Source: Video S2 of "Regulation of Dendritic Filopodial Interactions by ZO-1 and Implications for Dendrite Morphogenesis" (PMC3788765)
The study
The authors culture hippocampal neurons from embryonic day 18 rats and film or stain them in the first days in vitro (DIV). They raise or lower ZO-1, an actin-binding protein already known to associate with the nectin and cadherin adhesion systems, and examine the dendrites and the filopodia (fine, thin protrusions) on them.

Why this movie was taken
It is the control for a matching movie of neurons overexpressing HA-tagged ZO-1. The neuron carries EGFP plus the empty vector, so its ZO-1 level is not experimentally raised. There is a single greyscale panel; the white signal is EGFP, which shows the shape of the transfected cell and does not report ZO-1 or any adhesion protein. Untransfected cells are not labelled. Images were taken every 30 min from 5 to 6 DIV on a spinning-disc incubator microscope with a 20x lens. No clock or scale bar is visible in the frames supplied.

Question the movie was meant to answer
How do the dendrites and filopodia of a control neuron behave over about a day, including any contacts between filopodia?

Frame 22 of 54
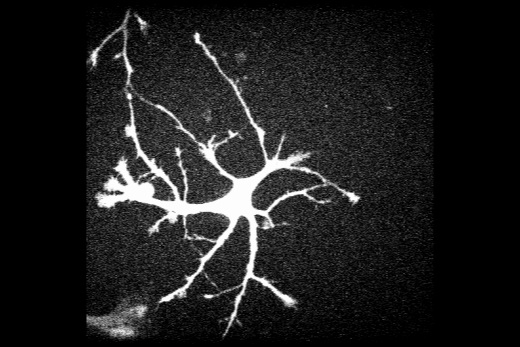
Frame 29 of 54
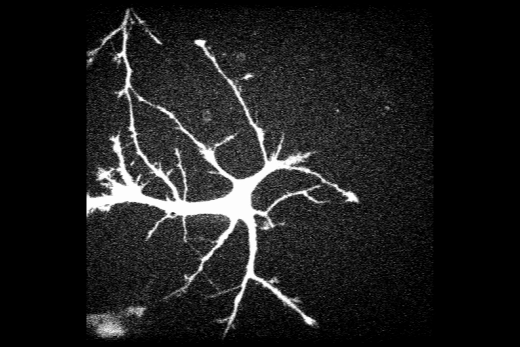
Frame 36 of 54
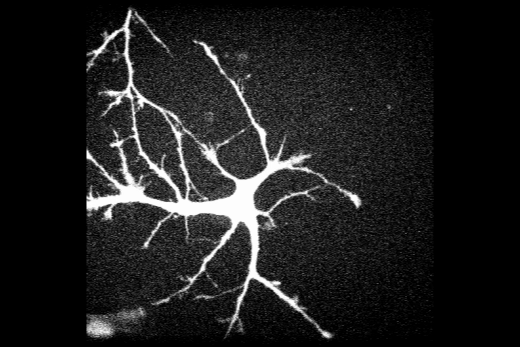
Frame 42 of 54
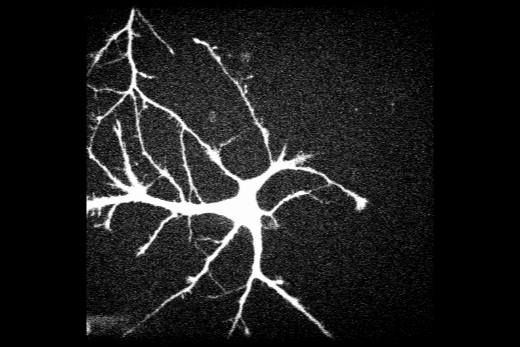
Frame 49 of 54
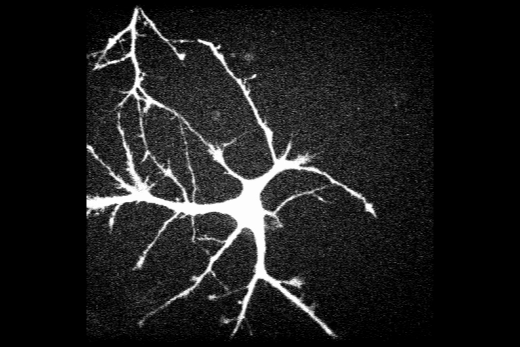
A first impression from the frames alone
A front appears to switch tracks and land on the thick dendrite, giving the upright branch a second root. The front occupies the axonal shaft at 34. At 35 the shaft is joined to the upright branch and a swelling lies near that branch's base. At 36 fine fingers splay from the base onto the dendrite, leaving a second foot that persists to about 47. This sequence could be a growth cone following the axon, turning down the upright branch and landing on the dendrite. If it came from the long branch, the dendrite would have closed a loop on itself; if from an incoming axon, this could be the start of an axon-dendrite contact. The route is inferred across 30-minute gaps; a basal sprout coinciding with outward growth of the upright branch could look the same.

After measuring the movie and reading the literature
Nerve fibre tip may cross onto neighbouring dendrite
In one cultured nerve cell, one thickening spread along a fine process, the process then joined a side branch of a thick dendrite, and a second foot appeared on that dendrite for about five hours; a single growing tip travelling that route is the likeliest reading, but pictures half an hour apart cannot prove it.

What cannot be tested here comes first: at 30 min per frame and with one EGFP label, neither the path of the tip nor the identity of the two processes can be shown. The claim rests on one event in one cell.

The events themselves are real. The oblique shaft widens near the junction at frames 32-33 and out to about 56 px by 34. A side branch of the thick dendrite, present from frame 1, has its tip about 14 px from that shaft at 33-34 and is joined to it at 35, bending toward the junction. In that frame its lower part is twice its recent width (8.1 against 4.1 +/- 0.2 px) and bears side fingers. At 36 fingers spread from a fork low on the branch to the dendrite. A second foot is separable in 10 of 11 frames from 36 to 46, visible by eye in the other, faint at 47 and gone later.

The likeliest reading, about 55%, is a growth cone descending along the shaft and then the branch. The upper tree's side branches point down and outward, and it brightens while the soma-side shaft dims (correlation -0.59), which suggests a supply from outside the frame. A second front reaches the oblique shaft at 53-54 but does not enter the branch before the movie ends. In Video S1, a bright front advances along a thin process running between two visible cell bodies, a related event judged by eye. None of four other movies shows the full sequence, and three were sampled coarsely.

Several measurements count against it. The step from 34 to 35 is 73 px against 28 and 22 px. The early swelling is partly a fixed branch-point thickening. Weak peaks appear near the foot site in 15 of 35 earlier frames, in three of them in two rows. The branch also enlarges at its own tip at 12 and 15-19 with no incoming front. A high thickening at 36 fits a wave rising from the dendrite; actin waves widen hippocampal shafts and run outward. The brightness trends are slow and from one cell.

The paper's figure for this cell uses stills 8 h apart and enlarges another filopodium; the text read does not mention the event. Growth along neighbouring shafts is the general view of bundling. This is probably a new case of familiar behaviour. Only the transfer onto a dendritic side branch with a transient second foot is left as new, and minute-scale two-colour imaging is needed to test it.

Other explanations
1. Upright branch's own tip reached the shaft while an anterograde actin wave rose from the dendrite (25%). For: tip enlarged at 31-34; low thickening at 35 then high at 36 fits an upward wave; waves widen shafts (PMC4805541) and run soma to tip (PMC5372798). Against: does not explain the oblique widening just before, the thick bend to the junction side, or the downward-pointing fingers.
2. Independent basal sprout (15%). For: filopodia are common here and weak two-row peaks occur at f3, f6 and f30. Against: the only lasting foot appears one frame after the only basal swelling in f20-36, and forks from the shaft.
3. Long branch or own axon looping back (about 15%, inside the descending route). For: the long branch shares the junction. Against: branch directions and opposed brightness trends, both weak.
4. Shaft zippering: contributes, since the join slides and two strands show at 36, but cannot make the basal swelling.
5. Drift, focus, display or other (5%): drift is small and the change local.

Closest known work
Nearest opened: PMC5478281 (passages). Olfactory axons in culture; cites growth cones latching on to and moving along a neighbouring axon shaft as the general view and shows shaft zippering. Same: following a shaft, sliding joins. Differs: axon on axon, no dendrite landing.
PMC5372798 (passages opened): growth-cone-like actin waves, soma to tip in hippocampal neurites. PMC4805541 (passages opened): such waves widen the shaft. Both support rival 1 and stay within one neurite.
PMC6168249 (abstract only): actin blobs move both ways in dendrites and stall where branches emerge.
PMC2845293 (Flynn 2009) could not be opened.
Left as new: only the apparent transfer onto a dendritic side branch followed by a second foot, seen once. Searches covered titles and abstracts, so absence in print is not established.

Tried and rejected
Integrated-intensity kymograph: too affected by path wobble and 1-2 px jitter for a velocity; thresholded width used instead. Speed in micrometres: dropped, because the Figure 3Ba bar labelled 10 um would imply an implausibly small soma, so steps stay in pixels. Idea that the oblique shaft simply split: rejected, because the upright branch was a separate side branch of the dendrite from frame 1. Full-rate inspection of S3-S5 was not done.

